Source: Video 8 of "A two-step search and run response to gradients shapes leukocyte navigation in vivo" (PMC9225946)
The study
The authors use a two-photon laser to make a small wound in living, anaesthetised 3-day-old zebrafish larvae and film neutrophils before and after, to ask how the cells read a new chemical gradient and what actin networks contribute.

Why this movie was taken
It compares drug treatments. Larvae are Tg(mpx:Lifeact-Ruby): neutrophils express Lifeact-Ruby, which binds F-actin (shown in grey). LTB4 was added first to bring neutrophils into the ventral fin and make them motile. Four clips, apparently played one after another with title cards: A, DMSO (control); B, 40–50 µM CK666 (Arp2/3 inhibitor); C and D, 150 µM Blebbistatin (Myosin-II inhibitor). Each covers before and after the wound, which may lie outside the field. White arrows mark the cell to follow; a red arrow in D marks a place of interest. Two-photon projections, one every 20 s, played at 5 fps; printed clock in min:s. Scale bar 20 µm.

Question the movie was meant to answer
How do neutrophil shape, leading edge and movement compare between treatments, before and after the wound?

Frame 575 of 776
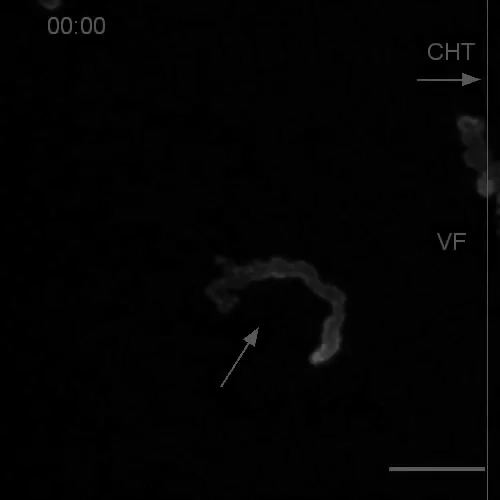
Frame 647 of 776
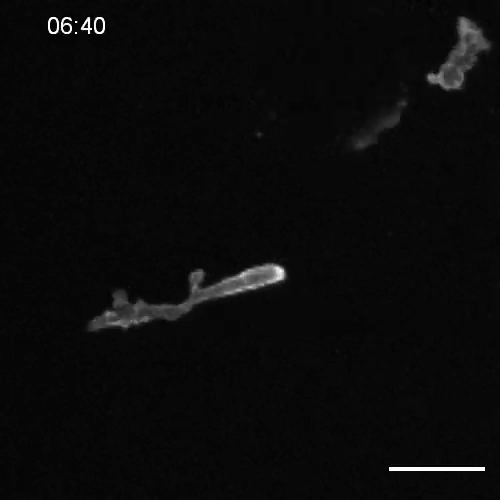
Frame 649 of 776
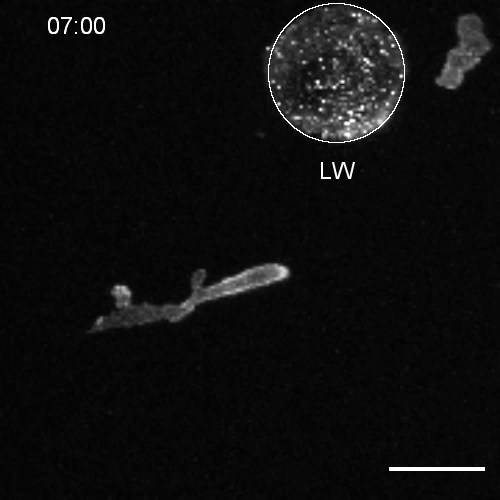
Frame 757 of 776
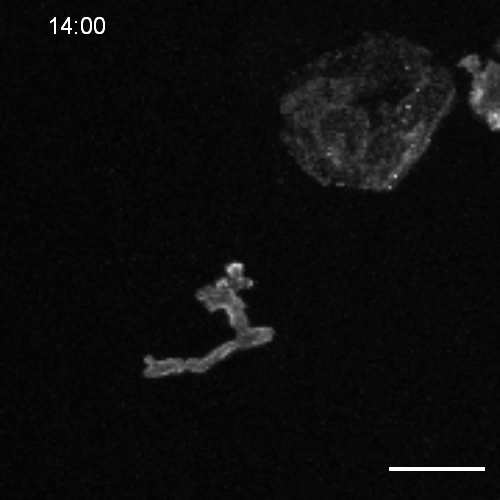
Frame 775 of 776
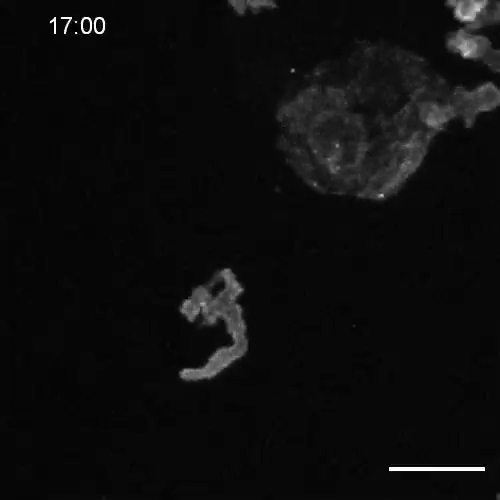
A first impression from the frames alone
New front forms on the mid-flank, although the F-actin-rich rear tip is nearest the wound. Seen: at LW the blunt rear tip is the closest part of the cell to the wound (about 27 µm) and the old front is the farthest (about 60 µm). Neither becomes the new front. An F-actin-rich arm grows from the flank where the cell changes from thin tube to wide rear, and the red arrow marks it at 11:40. The old rear is then absorbed and the old front becomes the tail. Inference: attractant concentration alone does not choose the site. The rear seems refractory, so the new front may form at the nearest permissive flank, perhaps set by a rear-to-front polarity boundary, the nucleus or the change in cortex curvature. The authors marked the arm; the mismatch with the nearest point and the position at the width transition are the unexplained parts.

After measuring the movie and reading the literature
Drugged neutrophil starts a new front mid-side
In one immune cell (1 of 4 drug-treated cells followed in this movie), a new front grew from the cell's side after a nearby wound rather than from the tail tip nearest the wound, and what chose that spot cannot be told from one case.

One Blebbistatin-treated neutrophil, of 4 followed in this movie, grew a new front from mid-flank after the wound. What chose the site cannot be tested here: no signalling reporter was imaged, and one cell cannot separate a rule from chance.

The reader's geometry is mostly right. At wounding the stretched cell (about 43 µm) has its rear tip 27 µm and its old front 58 µm from the wound edge, and tissue and cell then drift together. From 09:40 an F-actin-rich arm grows on the wound-facing flank, 15.5 µm from the rear tip. Its base is 32.5-35 µm from the wound; the closest membrane is about 25.5 µm away. The rear is absorbed and the old front becomes the tail.

Several measurements go against the proposed meaning. The arm starts about 9 µm behind the neck, in a gradual taper, so a width boundary is not supported. A random flank point would lie as far from the tail tip 64% of the time. Rear Lifeact faded before the arm grew. The arm points 26-56 degrees off the wound and approach is not sustained.

The site also has a history. A side branch left from a split front stood on the same flank until 07:20 and had withdrawn by 08:00. Its base was 4.5-4.7 µm from the new arm, but such closeness arises by chance 22-43% of the time. A purely spontaneous arm is possible too, though 0 of about 5 pre-wound branches was first seen more than about 10 µm from the front.

The core event is in the source paper. Fig. 5A shows this very cell, and Fig. 5C reports rear/side fronts in about 45% of 13 Blebbistatin cells and in none of 17 DMSO or 11 CK666 cells. Fig. S5, Fig. 6 and the review-history passages add no site geometry. Neutrophil-like cells are already known to have insensitive backs and sensitive lateral edges, and rears made refractory by myosin II. Yet the latter work finds that lowering contractility makes rears more responsive, which speaks against a simple refractory tail here.

It did not repeat in V4 or V7, where one cell each was checked closely. What remains new is a description: the position of one arm and one earlier branch. Measuring both in the authors' 13 cells would decide whether either matters.

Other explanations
(a) Site primed by the withdrawn pre-wound branch, about 0.12. FOR: same flank, 4.5-4.7 µm apart, foci in between. AGAINST: bases differ; about 100 s gap; chance closeness is P = 0.22 on the whole flank, 0.32 or 0.43 on narrower stretches. n = 1.
(b) Spontaneous lateral protrusion, wound irrelevant, about 0.3. FOR: the cell branches without a wound; arm is 26-56 degrees off, approach not sustained; the paper finds no directional speed bias under Blebbistatin. AGAINST: about 5 pre-wound side branches are all first seen within about 10 µm of the front and 0 of 5 arise mid-body, whereas this arm arises at 27 µm. Two of the 5 were already present in the first frame, so their birth is unseen; about 7 min of pre-wound film is short.
(c) Nearest permissive point at a sharp width or curvature boundary, under 0.1: AGAINST, arm is about 9 µm behind the neck.
(d) Nucleus position and (e) fin-tissue gaps: not labelled, untestable.
(f) Artefact: rejected for the arm itself (followed over many time points; registration correlation 0.95-0.995 from 07:00). Projection hides depth, so 3D nearest points are unknown.

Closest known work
Nearest: PMC9225946 (source, opened): the same cell and event; left as new is only the site geometry and the earlier branch, n = 1. PMC8595366 (opened): HL-60 in 1D channels, rear refractory through RhoA/myosin II, ROCK inhibition increases reversal; no flank, in vitro. PMC10553818 (opened): HL-60 backs insensitive, lateral edges sensitive to opto-PI3K; no myosin inhibition, 2D. PMC7265309 (opened): dendritic cells need contractility to retract competing protrusions; other cell type. PMC7877599 (abstract only): about 20 s memory of the last pseudopod position in Dictyostelium; shorter than the 100 s gap here.

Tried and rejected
Width boundary: rejected; the position of steepest widening was unstable (19.5-29 µm). Same-spot regrowth of the old branch: rejected, 4.5-4.7 µm apart. Drift: rejected as cause of the distances. Site choice against chance: not significant for distance from the rear (P = 0.64) or from the old branch (P = 0.22-0.43). Registration at 06:20 poor (0.90), not used. Branch finder missed the branch at 08:20 mm scale heights below 3.3 µm and lost one in frame 629, so the count of about 5 pre-wound branches is grouped by eye. Repeat sought in clip C, V4, V7: none.

